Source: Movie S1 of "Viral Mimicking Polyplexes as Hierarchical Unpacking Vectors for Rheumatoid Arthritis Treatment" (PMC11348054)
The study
The authors make nanoparticles (CKS polyplexes) with a cationic nanogel core carrying the anti-inflammatory drug cyclosporin A and a hyaluronic acid shell designed to bind CD44 and to come off in reactive oxygen species. They test them in cells and in mice with collagen-induced arthritis (CIA).

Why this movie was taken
It is part of the in vivo distribution tests. CKS labelled with the near-infrared dye Alexa Fluor 750 is injected into the tail vein of a CIA mouse, which is followed by near-infrared fluorescence imaging. A companion movie shows a normal mouse. There is one panel: a greyscale view of the rear of the body, hind limbs and tail, with fluorescence overlaid in false colour (apparently blue low, through green, to red high; no colour bar is shown). A small dark object lies to the right of the tail; the paper does not identify it. No clock or scale bar is printed, and the movie's frame interval and duration are not stated; the related figure covers 0 to 2 h.

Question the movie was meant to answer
After injection into the tail vein, where does the labelled material go in an arthritic mouse, and how does the signal change over time?

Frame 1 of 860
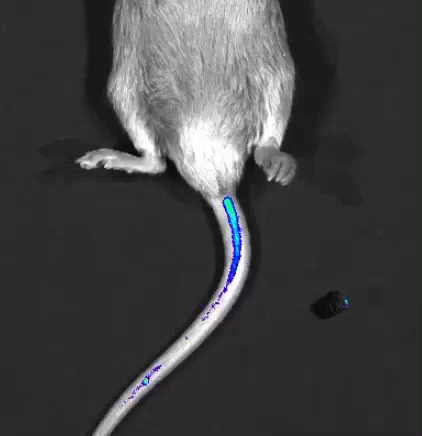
The mouse's tail vein is carrying the labelled CKS polyplexes, or still holding some of them, on the route into the general circulation. Alexa Fluor 750 signal forms a narrow tract along the proximal tail, strongest at its base, as expected for dye confined to a superficial vein rather than spread through tail tissue. Farther toward the tip the signal breaks into faint patches around one small brighter focus, possibly the needle site or a little retained dose.

Tail veins normally drain through the caudal vena cava to the right heart and lungs, and arteries then distribute the particles to the body, including the paws. In arthritic joints generally, inflamed synovium has leaky vessels and many CD44-bearing macrophages and fibroblasts, so particles could escape there and bind through their hyaluronic acid shell. The movie tests whether signal arrives and stays in such tissue. It tracks the dye only, so it cannot show CD44 binding, shell shedding or cyclosporin release.

At this moment neither hind paw nor the visible trunk shows signal above the display threshold. The tract's sharp end at the rump probably marks where the vein runs deeper under tissue and fur, which weaken the fluorescence, so dye may already be farther inside.

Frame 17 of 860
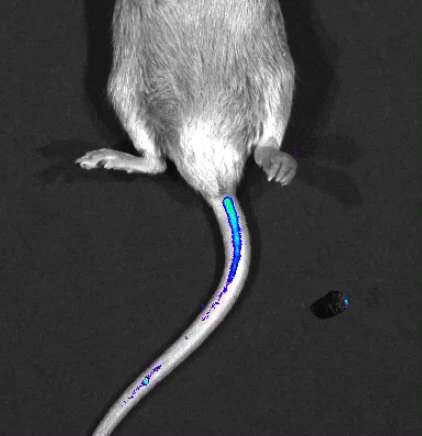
The labelled CKS polyplexes show no detectable redistribution over this interval. The Alexa Fluor 750 tract in the proximal tail vein, the fainter patches farther out and the small bright focus all keep the same place, extent and strength, and neither hind paw nor the trunk rises above threshold. A bolus moving with venous blood would be expected to shift or fade within seconds, so an unchanged tract could mean that some particles are retained along the vein, for example by slow flow or by sticking to its wall.

However, even the faint, threshold-level patches keep nearly the same outline, so these frames probably repeat a single fluorescence exposure. If so, little or no biological time has passed, and the stillness is not evidence for retention. A faint speck that appears beside one hind paw lies off the limb, so it does not indicate that particles have reached the joint.

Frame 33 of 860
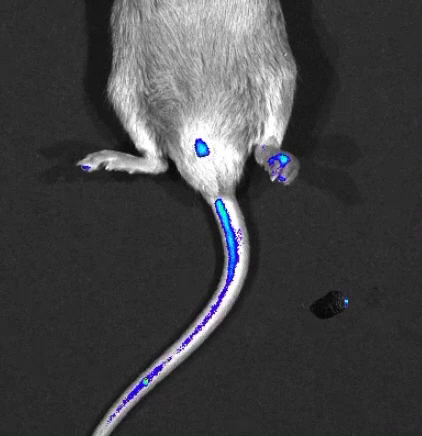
The circulation has now carried labelled CKS beyond the tail vein, and Alexa Fluor 750 rises in both hind paws. One paw shows several patches across its foot and digits that strengthen and spread, with faint specks toward the ankle; the other shows only a small digital spot. This early signal could be blood in paw vessels, leakage into inflamed tissue, or both. The asymmetry may reflect uneven arthritis, but paw posture could also contribute.

A midline pelvic patch enlarges and brightens too. It may be dye collecting in the bladder, which would suggest free dye or small fragments cleared by the kidneys, or a vessel near the surface.

The tail-base peak weakens slightly while signal extends along the distal tail, which would suit a bolus draining and circulating particles returning through tail vessels. However, the tract at the base also jumps from mid-tail toward one edge while the tail's outline and the distal focus stay put. The tail base has probably rolled about its long axis, so part of that weakening could be a change of viewing angle. The gains arrive in two steps separated by unchanged frames, supporting the earlier view that exposures are repeated, so their true rates are unknown.

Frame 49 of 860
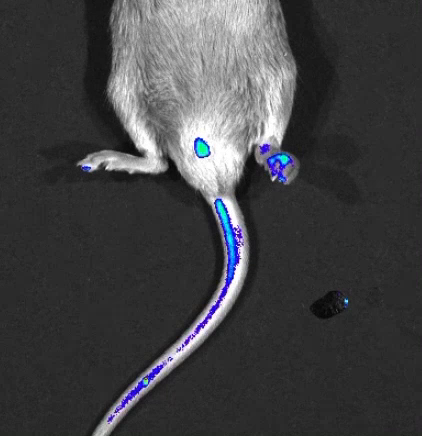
The arthritic paw and the midline pelvic site keep gaining labelled CKS, or dye released from it, while the proximal tail vein stays about as bright as before. In the more strongly labelled paw, scattered patches join into a broader area and the faint specks near the ankle fill into a distinct patch. The opposite paw still shows only its small digital spot, slightly stronger. Rising paw signal beside a steady tail tract hints at accumulation, perhaps leakage into inflamed tissue, but blood still mixing and filling paw vessels could do the same.

The pelvic patch brightens much more than it spreads, which fits a confined compartment filling, such as the bladder, though dye in thinly furred perineal or genital skin is also possible. Along the tail, faint signal grows beside the main tract and slightly toward the tip, probably recirculating particles in neighbouring vessels, or some local leakage. These gains appear together as one step, again consistent with a new exposure.

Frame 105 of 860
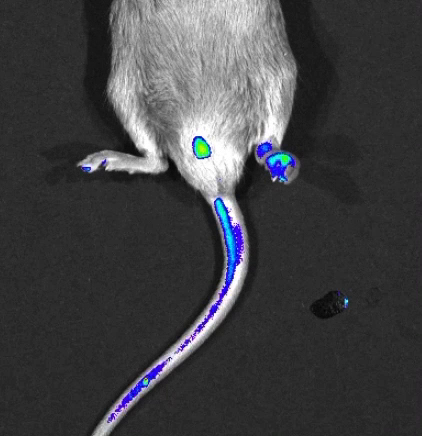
Labelled CKS, or dye released from it, keeps building up in the paws and pelvic site without a matching loss from the proximal tail vein. In the more strongly labelled paw, the ankle patch brightens and becomes continuous, and the foot's peak rises above that of the tail tract. The opposite paw gains only a second small spot. The bright edge of the object beside the tail rises only slightly, so a change in display scale is unlikely to explain most of these gains.

Simple filling of paw vessels should level off once blood has mixed, so the continued rise over several evenly spaced exposures favours leakage into inflamed tissue. Without a time scale, though, vascular filling remains possible, and retention by CD44 is untested.

The pelvic patch becomes the most intense site, and its outline grows by about a third as it does so. That still fits urine collecting in the bladder, although a brightening source also looks wider because its scattered halo crosses the display threshold. Beside the main tail tract, scattered signal merges into a faint band, probably a neighbouring vessel or local leakage, while the tract itself changes little.

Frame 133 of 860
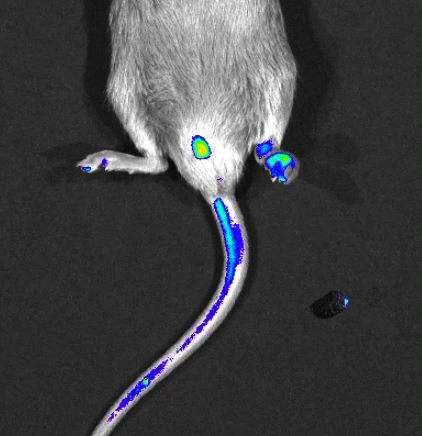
The pelvic compartment keeps gaining labelled CKS, or dye released from it, more clearly than the paws do. Its centre brightens in small steps while its outline barely changes, which fits urine filling the bladder, although poorly furred genital skin is still possible. The more strongly labelled paw gains modestly over its foot and ankle, and the second spot on the opposite paw enlarges. These small gains are compatible with slow leakage into inflamed tissue or with vessels nearing equilibrium with the blood.

In the proximal tail, the faint band thickens and joins the main tract, which holds its strength, so a neighbouring vessel is probably filling or some dye is leaking locally. A faint midline speck near the tail base grows into a small spot, perhaps circulating dye showing through thin perianal skin.

The object beside the tail also gains faint specks, so it is a weaker control than I suggested earlier, and a slight background or display shift could contribute to the faintest gains.

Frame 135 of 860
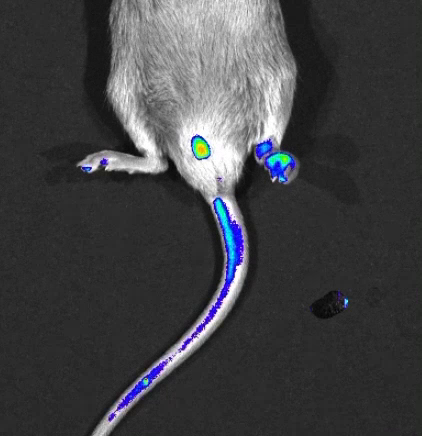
The labelled CKS, or dye released from it, continues its slow redistribution with only a small step, one new exposure. The pelvic site shows the clearest gain: its centre becomes slightly more intense within an almost unchanged outline, as expected if the bladder is still collecting cleared dye, though this view cannot confirm the organ.

The band beside the main tract in the proximal tail becomes slightly more continuous while the tract itself holds its strength. That fits a neighbouring vessel filling or slight local leakage, but much of the change is at the threshold along its edge. Faint signal farther down the tail shifts only at its ragged margins, so it gives no evidence of directed flow.

The more strongly labelled foot and ankle gain a few per cent, so delivery there still exceeds loss, and the second spot on the opposite paw enlarges slightly. A single step this small cannot separate tissue retention from dye in blood. The midline speck near the tail base does not grow further, and its earlier gain may have been partly threshold noise.

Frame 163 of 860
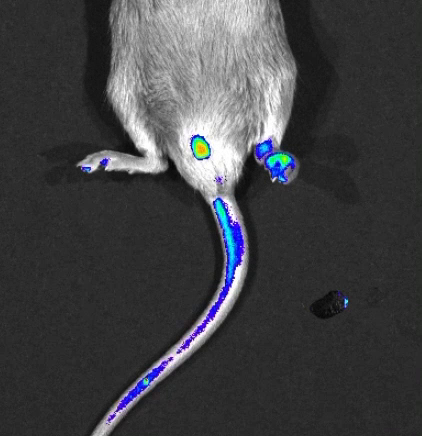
Circulating CKS, or dye released from it, is still slowly reaching the hind-end tissues, with no sign of washout. In the more strongly labelled limb the ankle patch brightens slightly and the foot holds or gains a little, while the second spot on the opposite paw enlarges marginally. Such slow gains fit continued leakage into inflamed tissue against a nearly settled blood level, but do not prove it.

The pelvic site's intense centre broadens within the same outline, still compatible with bladder filling. The midline speck near the tail base becomes a small, persistent cluster, so my suggestion that its gain was partly noise looks weaker; thin, well-perfused perianal skin is a plausible source. The object beside the tail does not brighten in parallel, which argues against a general display shift.

The proximal tail tract stays strong, so some dose probably remains in or around the vein. Farther out, a short break in the faint signal opens slightly while the distal end extends marginally, too little to show directed flow.

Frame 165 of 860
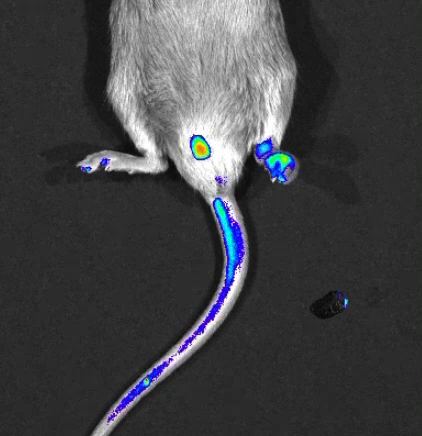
Labelled CKS, or dye released from it, is still arriving, and this single new exposure brings a small rise at almost every labelled site. The strongly labelled foot gains about 7% and its ankle rather more, and the pelvic site and the proximal and distal tail each gain roughly 7 to 10%. The spots on the opposite paw and the midline cluster near the tail base grow a little within ragged outlines. Supply to the tissues therefore still exceeds loss, as slow leakage and continued clearance into urine would give, but a shared step cannot separate dye held in inflamed paw tissue from dye in its vessels.

In the distal tail, the break I described as opening now nearly closes again as faint signal reappears across it, so that change was probably threshold flicker in a weakly filled stretch of vein rather than blood draining from it. The small bright focus farther out stays in place, which still suits a little dose retained at the needle site.

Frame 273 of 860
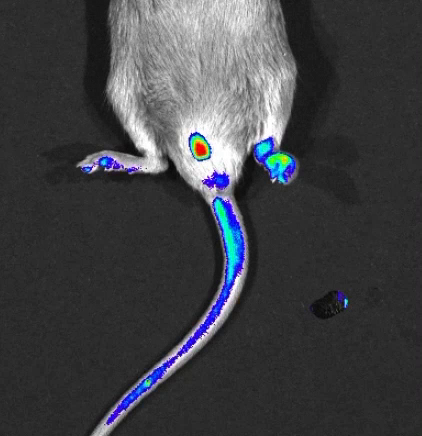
Labelled CKS, or dye released from it, is now rising gradually across the whole hind end, not just in one paw. In the less labelled limb, the spots strengthen and signal spreads along the foot toward the ankle, while the opposite foot and ankle also brighten. The midline cluster near the tail base grows into a solid patch, probably in thinly furred, well-perfused perianal skin. Slow leakage into tissue would explain this, but a shared rise is not evidence of joint-specific targeting. The object beside the tail, which has no blood supply, also gains a faint area at one end, so a small non-biological contribution to the weakest rises is possible.

The tail gains too: the main tract brightens, the neighbouring band broadens and the distal break closes lastingly. The paws are therefore not visibly filling at the tail's expense. Recirculation and local leakage are likely; less self-quenching as particles loosen is a more speculative possibility. My earlier idea of a nearly settled blood level now looks less secure.

The pelvic site brightens most at its centre and enlarges slightly, still compatible with bladder filling, but its centre has now reached the top of the display, so further gains there are hidden.

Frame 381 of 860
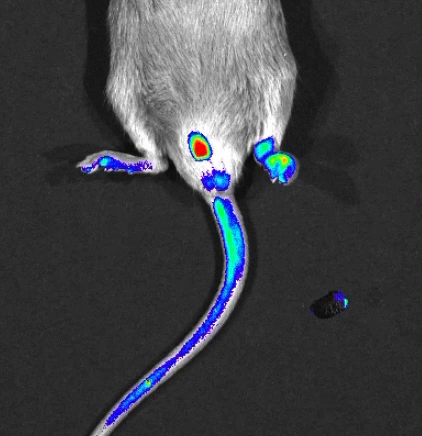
Labelled CKS, or dye released from it, is still slowly entering the weakly labelled tissues, while the strongly labelled paw is nearly level. In the less labelled limb, scattered patches join into a band along the foot toward the heel, with a smaller gain at its brightest spot. The opposite foot gains less than a tenth and its ankle about a fifth. The stronger paw may be nearing a balance between delivery and washout, with slower leakage continuing elsewhere. However, a small rise looks larger where tissue crosses the display threshold, and the faint area on the object also expands.

The midline patch near the tail base brightens into two adjoining lobes, which suits paired perianal or perineal tissue better than a single vessel. The proximal tail brightens gradually and the boundary between tract and neighbouring band blurs, so local leakage or retention there is increasingly plausible, although recirculation could contribute. The pelvic site's saturated core enlarges by about half, so it is still gaining dye, as a filling bladder would, but its true peak is hidden.

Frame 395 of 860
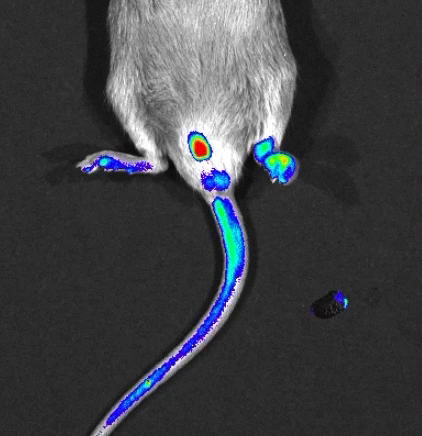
The labelled CKS, or dye released from it, is still entering the hind end, but only one new exposure falls in this interval, so the changes are small. The less labelled foot shows the most convincing one: its band toward the heel becomes more continuous and gains about a tenth. The opposite foot and ankle are almost level, with at most a marginal gain. This suits slow leakage into tissue with little loss, but it cannot separate particles held in inflamed synovium from those still in blood.

The proximal tail keeps its broad, strong signal and gains a few per cent, so dye retained in or around the vein is not visibly draining to supply the paws. The two perianal lobes gain slightly and the distal focus stays essentially the same; ragged margins do not show movement. The pelvic site keeps its outline around a saturated core, so continued bladder filling is possible but cannot be measured here.

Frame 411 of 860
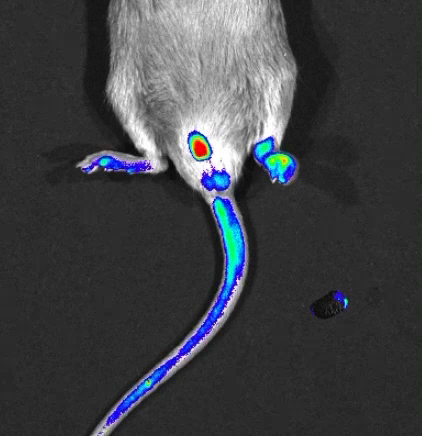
Labelled CKS, or dye released from it, keeps moving into the less labelled foot and the thinly covered tissue near the tail base, while the strongly labelled paw holds. In the less labelled foot the band toward the heel strengthens by about a sixth over two exposures, although its end stays ragged. The paired perianal or perineal lobes fill in slightly. A sparse trail of signal also lies between them and the pelvic site, probably because skin there is reaching the display threshold as dye slowly builds up. The trail's specks come and go between exposures, so they do not show dye travelling from one site to the other. If the mouse lies belly up, an oval site just ahead of paired lobes would also suit urine-wet genital skin and scrotal or perineal tissue, so the bladder reading remains uncertain.

The strongly labelled foot and its ankle hold. Its supply and loss are therefore nearly matched, or both are slow, while the other foot is still filling. The tail tract also holds or gains slightly, giving no sign of washout or of a retained dose draining to supply the paws.

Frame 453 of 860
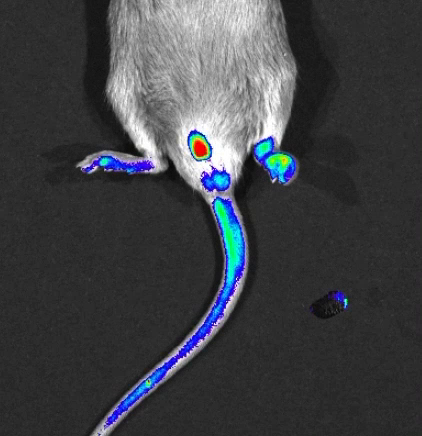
Labelled CKS, or dye released from it, continues to spread slowly in three places: the less labelled foot, the perianal or perineal lobes and the tail. The foot's band toward the heel gains about a sixth and becomes more solid. The lobes extend slightly forward, and their centres brighten a little, so dye is accumulating there rather than only flickering at the margin.

In the tail, the moderate signal beside the main tract becomes slightly broader and more even, and faint signal farther along the same flank gains a ragged fringe, while the tract's own peak holds. That would suit slow leakage from the vein into surrounding tissue, or a neighbouring vessel still filling, but the fringe is close to threshold flicker.

The strongly labelled foot and its ankle hold, with no convincing gain or washout. This plateau fits either retention in inflamed tissue or continued supply from blood matching loss. The pelvic core remains saturated, so its filling cannot be judged.

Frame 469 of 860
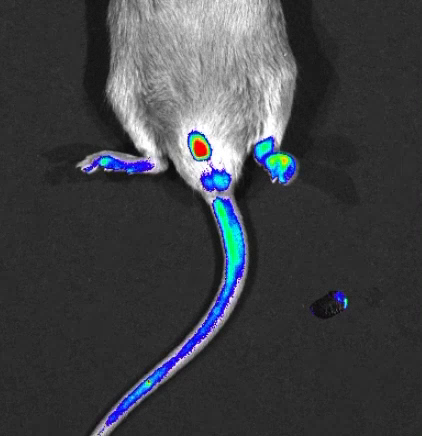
The less labelled foot and the perianal or perineal tissue keep gaining labelled CKS, or dye released from it, while the strongly labelled paw stays level. Over two further exposures the less labelled foot's band becomes more solid and gains about a tenth toward the heel, although its ragged end still shifts. The strongly labelled foot and ankle vary only within the exposure-to-exposure noise. Supply and loss in that paw are therefore nearly matched, or both are slow, and a plateau alone cannot tell dye held in inflamed synovium from dye in circulating blood.

The paired lobes brighten a little more. The signal ahead of them changes shape with each exposure but on balance gains, reaching most of the way to the pelvic site, so skin there is probably crossing the display threshold as dye builds up. The proximal tail stays broadly labelled without visible washout, consistent with dye retained in or around the vein or kept up by recirculation. The pelvic core is still saturated, so any further filling there stays hidden.

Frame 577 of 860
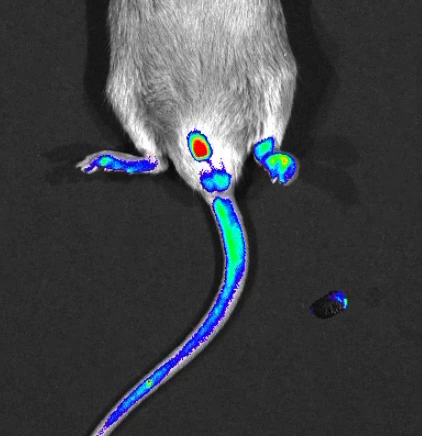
The less labelled foot and the tail are clearly still gaining labelled CKS, or dye released from it, so the hind end is not in balance. The foot's signal grows by about a third, and its band toward the heel by about half, reaching nearer the ankle with a ragged end. In the proximal tail the strong core becomes broader and more continuous through successive exposures, while moderate signal fills more of the width beside it. Blood simply draining from the injected vein should do the opposite, so local leakage, particles held along the vein wall or continued recirculation are more likely. Less self-quenching as particles loosen remains a guess.

The weakly labelled skin rises too. The perianal or perineal lobes brighten, and signal between them and the pelvic site now forms a nearly joined strand that persists through several exposures. The object beside the tail also gains, so part of the faintest rises could be non-biological.

The strongly labelled foot has stopped gaining, and its most intense spot shrinks slightly while the ankle holds. Loss there may be starting to exceed supply, but this change is small. The pelvic core remains saturated.

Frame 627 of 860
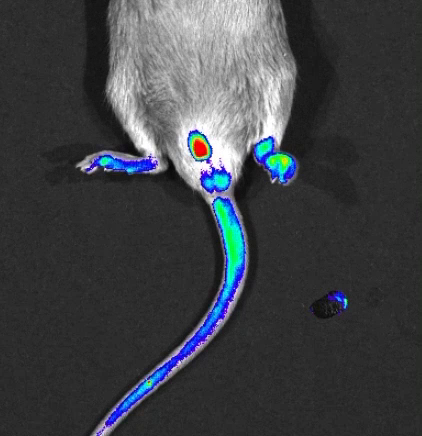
The less labelled foot and the tail still gain labelled CKS, or dye released from it, slowly, while the other sites hold. The foot's signal rises by less than a tenth, mainly in the band near the heel. The strongly labelled foot and ankle keep their extent and nearly their strength. That persistence would suit particles held in inflamed tissue, but long-circulating particles in paw vessels could look the same.

The proximal tail's strong core widens a little further within an almost unchanged labelled width, and faint signal farther out also fills in. Dye in or around the vein is therefore not draining visibly, and local leakage or recirculation still fits.

The paired perianal or perineal lobes hold. The strand toward the pelvic site breaks and re-forms in detail but keeps the extent it had reached, so it is a lasting gain in skin near the display threshold rather than a path along which dye can be seen moving. The saturated pelvic core and its outline hold, so continued filling there is possible but unproven.

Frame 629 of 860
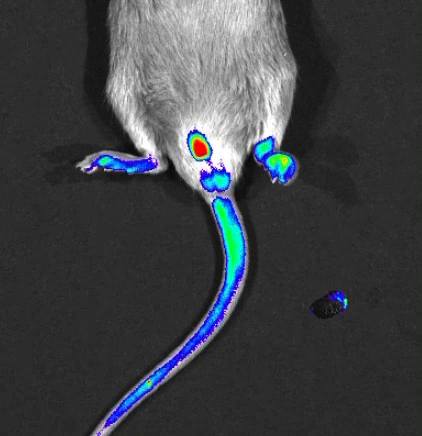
The hind end shows no measurable redistribution of labelled CKS, or dye released from it, over this very short interval. The strongly labelled foot and its ankle keep their extent. One of the foot's two local peaks dims slightly while the other holds, a difference no larger than the variation between neighbouring exposures, so it does not indicate washout. The less labelled foot's band and the broad proximal tail core also hold.

The specks between the perianal or perineal lobes and the pelvic site rearrange, and the lobes' forward margin fills in slightly, as expected for thinly covered skin sitting at the display threshold rather than dye passing between the two sites. The pelvic core is still saturated within the same outline.

This steadiness means only that delivery and loss are slow compared with the time between exposures. It cannot separate dye held in inflamed synovium from dye still in paw blood.

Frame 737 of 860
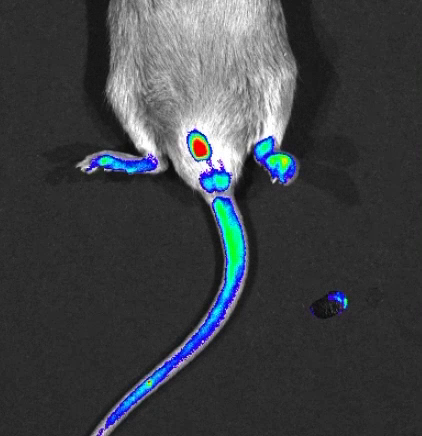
The two hind paws now move in opposite directions. The strongly labelled foot dims slightly, by about 5%, and its peak weakens, while the less labelled foot gains about a sixth, mostly toward the heel. In the stronger foot, labelled CKS, or dye released from it, is probably leaving a little faster than it arrives. Leaky vessels that filled the tissue early would also let dye return to blood or lymph sooner. Bleaching alone is unlikely, because neighbouring tissue brightens under the same light, but a small change in paw posture cannot be excluded. Its ankle is nearly level.

In the proximal tail the strong core becomes more intense, wider and more continuous within nearly the same labelled width, and faint signal fills in along the flank farther out. Dye held in or leaking around the injected vein, or continued recirculation, fits better than a draining bolus. The object beside the tail gains too, so part of these slow rises may be non-biological, although a general brightening could not make the stronger foot dim.

The perianal or perineal lobes widen marginally, while the specks ahead of them still come and go. The pelvic core remains saturated.

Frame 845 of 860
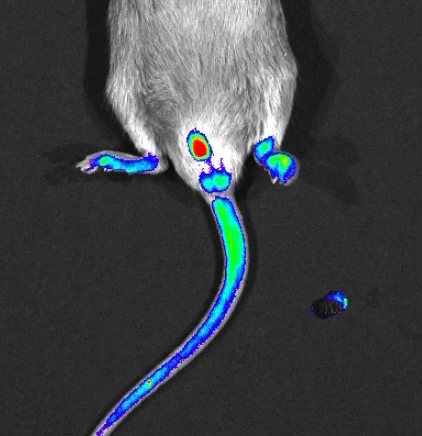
The tail and the less labelled foot still gain labelled CKS, or dye released from it, while the strongly labelled foot slowly loses it. In the proximal tail the strong core becomes more intense, and nearly doubles in width inside an unchanged labelled outline. A bolus that had simply drained would leave this segment dimmer, so material held in or leaking around the injected vein, perhaps topped up by recirculation, remains the better explanation.

The less labelled foot gains about a fifth, and its band toward the heel about a quarter. The strongly labelled foot dims by a further few per cent, its peak weakens, and its ankle is level or slightly weaker. Early filling followed by slow loss suits reversible leakage more than tight binding of all the dye, but this is a guess from a small change. Persistent blood supply could still feed both paws. Only comparison with the normal mouse could begin to show whether arthritis matters.

The perianal or perineal lobes brighten and fill in at their forward margin, though the specks ahead of them still vary between exposures. The object beside the tail also gains a little. The pelvic core remains saturated, so its filling stays hidden.

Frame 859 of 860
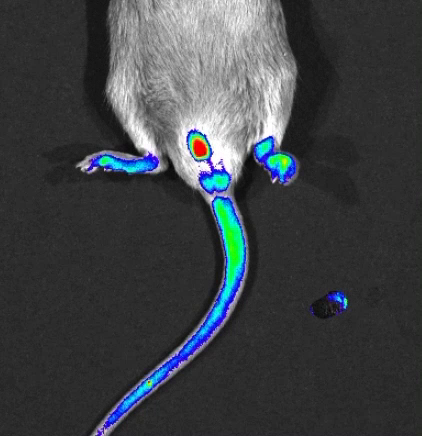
The hind end shows no clear net redistribution of labelled CKS, or dye released from it, in this last short interval, which adds one new exposure. The strongly labelled foot and ankle, the less labelled foot and the broad proximal tail core all hold to within exposure-to-exposure variation. So do the specks between the perianal or perineal lobes and the pelvic site.

The movie therefore ends with dye in both paws but on different courses: one foot filled early, levelled off and has since lost about 15% of its displayed signal, while the other was still filling. The tail, which gained slowly, never visibly washes out. Leaky inflamed vessels that exchange dye quickly in both directions would explain the first foot, but falling perfusion or a slight posture change could contribute. Particles still circulating could supply the second. The tail more probably holds dye in or around the injected vein, perhaps with recirculation. The saturated pelvic core could be bladder or urine-wet genital skin. Arthritis-specific uptake cannot be judged without the normal mouse, nor CD44 binding or drug release from dye alone.

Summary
The tail vein delivered the Alexa Fluor 750-labelled CKS to the circulation, which carried dye to hind-end tissues. The movie is built from 59 evenly spaced exposures, each held for about 14 or 15 frames; if it spans the related figure's 2 h, each step is roughly 2 min. At frame 1 dye lay mainly in a narrow tract in the proximal tail vein. By the second exposure (frame 19) it was in both hind paws and a midline pelvic site. One foot and its ankle filled fastest. That foot rose until about frame 383, held to about frame 530, then lost about 15% of its displayed signal by frame 859. The other foot filled slowly toward the heel and was still gaining at the end. The pelvic core reached the top of the display by about frame 250, and paired perianal or perineal lobes were clear by frame 381.

Leakage into tissue, supply from blood and retention around the injected vein could together produce this pattern. The object beside the tail, probably a faecal pellet, also brightens steadily (chow-fed mouse faeces can fluoresce in the near infrared [PMC10075996]). Part of the slow rises may therefore be non-biological, but a general brightening cannot explain one foot dimming while the other gains.

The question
The movie answers the question partly. Labelled material, or dye released from it, reaches both hind paws from frame 19, most strongly one foot and ankle. It also reaches a pelvic site and, later, perianal or perineal tissue (frames 273 to 381). The strong foot rises, levels and slowly declines; the other foot and the tail rise throughout.

In the companion movie of a normal mouse, the paws stay below threshold for most of the movie, and one foot becomes faintly labelled only near its end, from frame 335 of 389. This agrees with the authors' description of minimal joint accumulation. The tail there is also labelled and brightens, and midline sites appear, so those features are not specific to arthritis. The comparison is one mouse each, without a clock or shared colour bar, and with different paw postures. The movies do not show whether dye entered synovium or stayed in blood, nor CD44 binding, shell loss or drug release. Deeper organs and the upper body are unseen.

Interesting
The tail brightens and widens instead of draining (frames 133 to 859), as it also does in the normal mouse. Dye may have leaked around the vein or stuck to its wall, with recirculation adding to it; visible leakage was found in at least half of tail-vein injections in one rat PET study (PMC4635168). I am confident that the displayed signal rises but not of its cause. Tail sections stained for endothelium, and injection at another site, would test this.

The pelvic site brightens early while its outline expands more slowly, and its core soon saturates. It could be urine carrying free dye or small fragments, or genital skin. Hydrophilic dyes can come off polymer nanoparticles and distort the apparent distribution, including the kidney signal (PMC10059031), so I am moderately confident that clearance contributes. Urine chromatography, a free-dye control and imaging of the dissected bladder would test this.

The two feet follow different courses: one fills early and then slowly loses signal, while the other still gains at frame 859. Leakier, more inflamed vessels could both fill and clear faster; untargeted dyes accumulate in inflamed joints mainly through raised vascular permeability (PMC8543875). Unequal perfusion or posture could also explain it, so my confidence in the cause is low. Paw scoring, matched posture, a co-injected blood-pool tracer and imaging of perfused, dissected joints would test this.

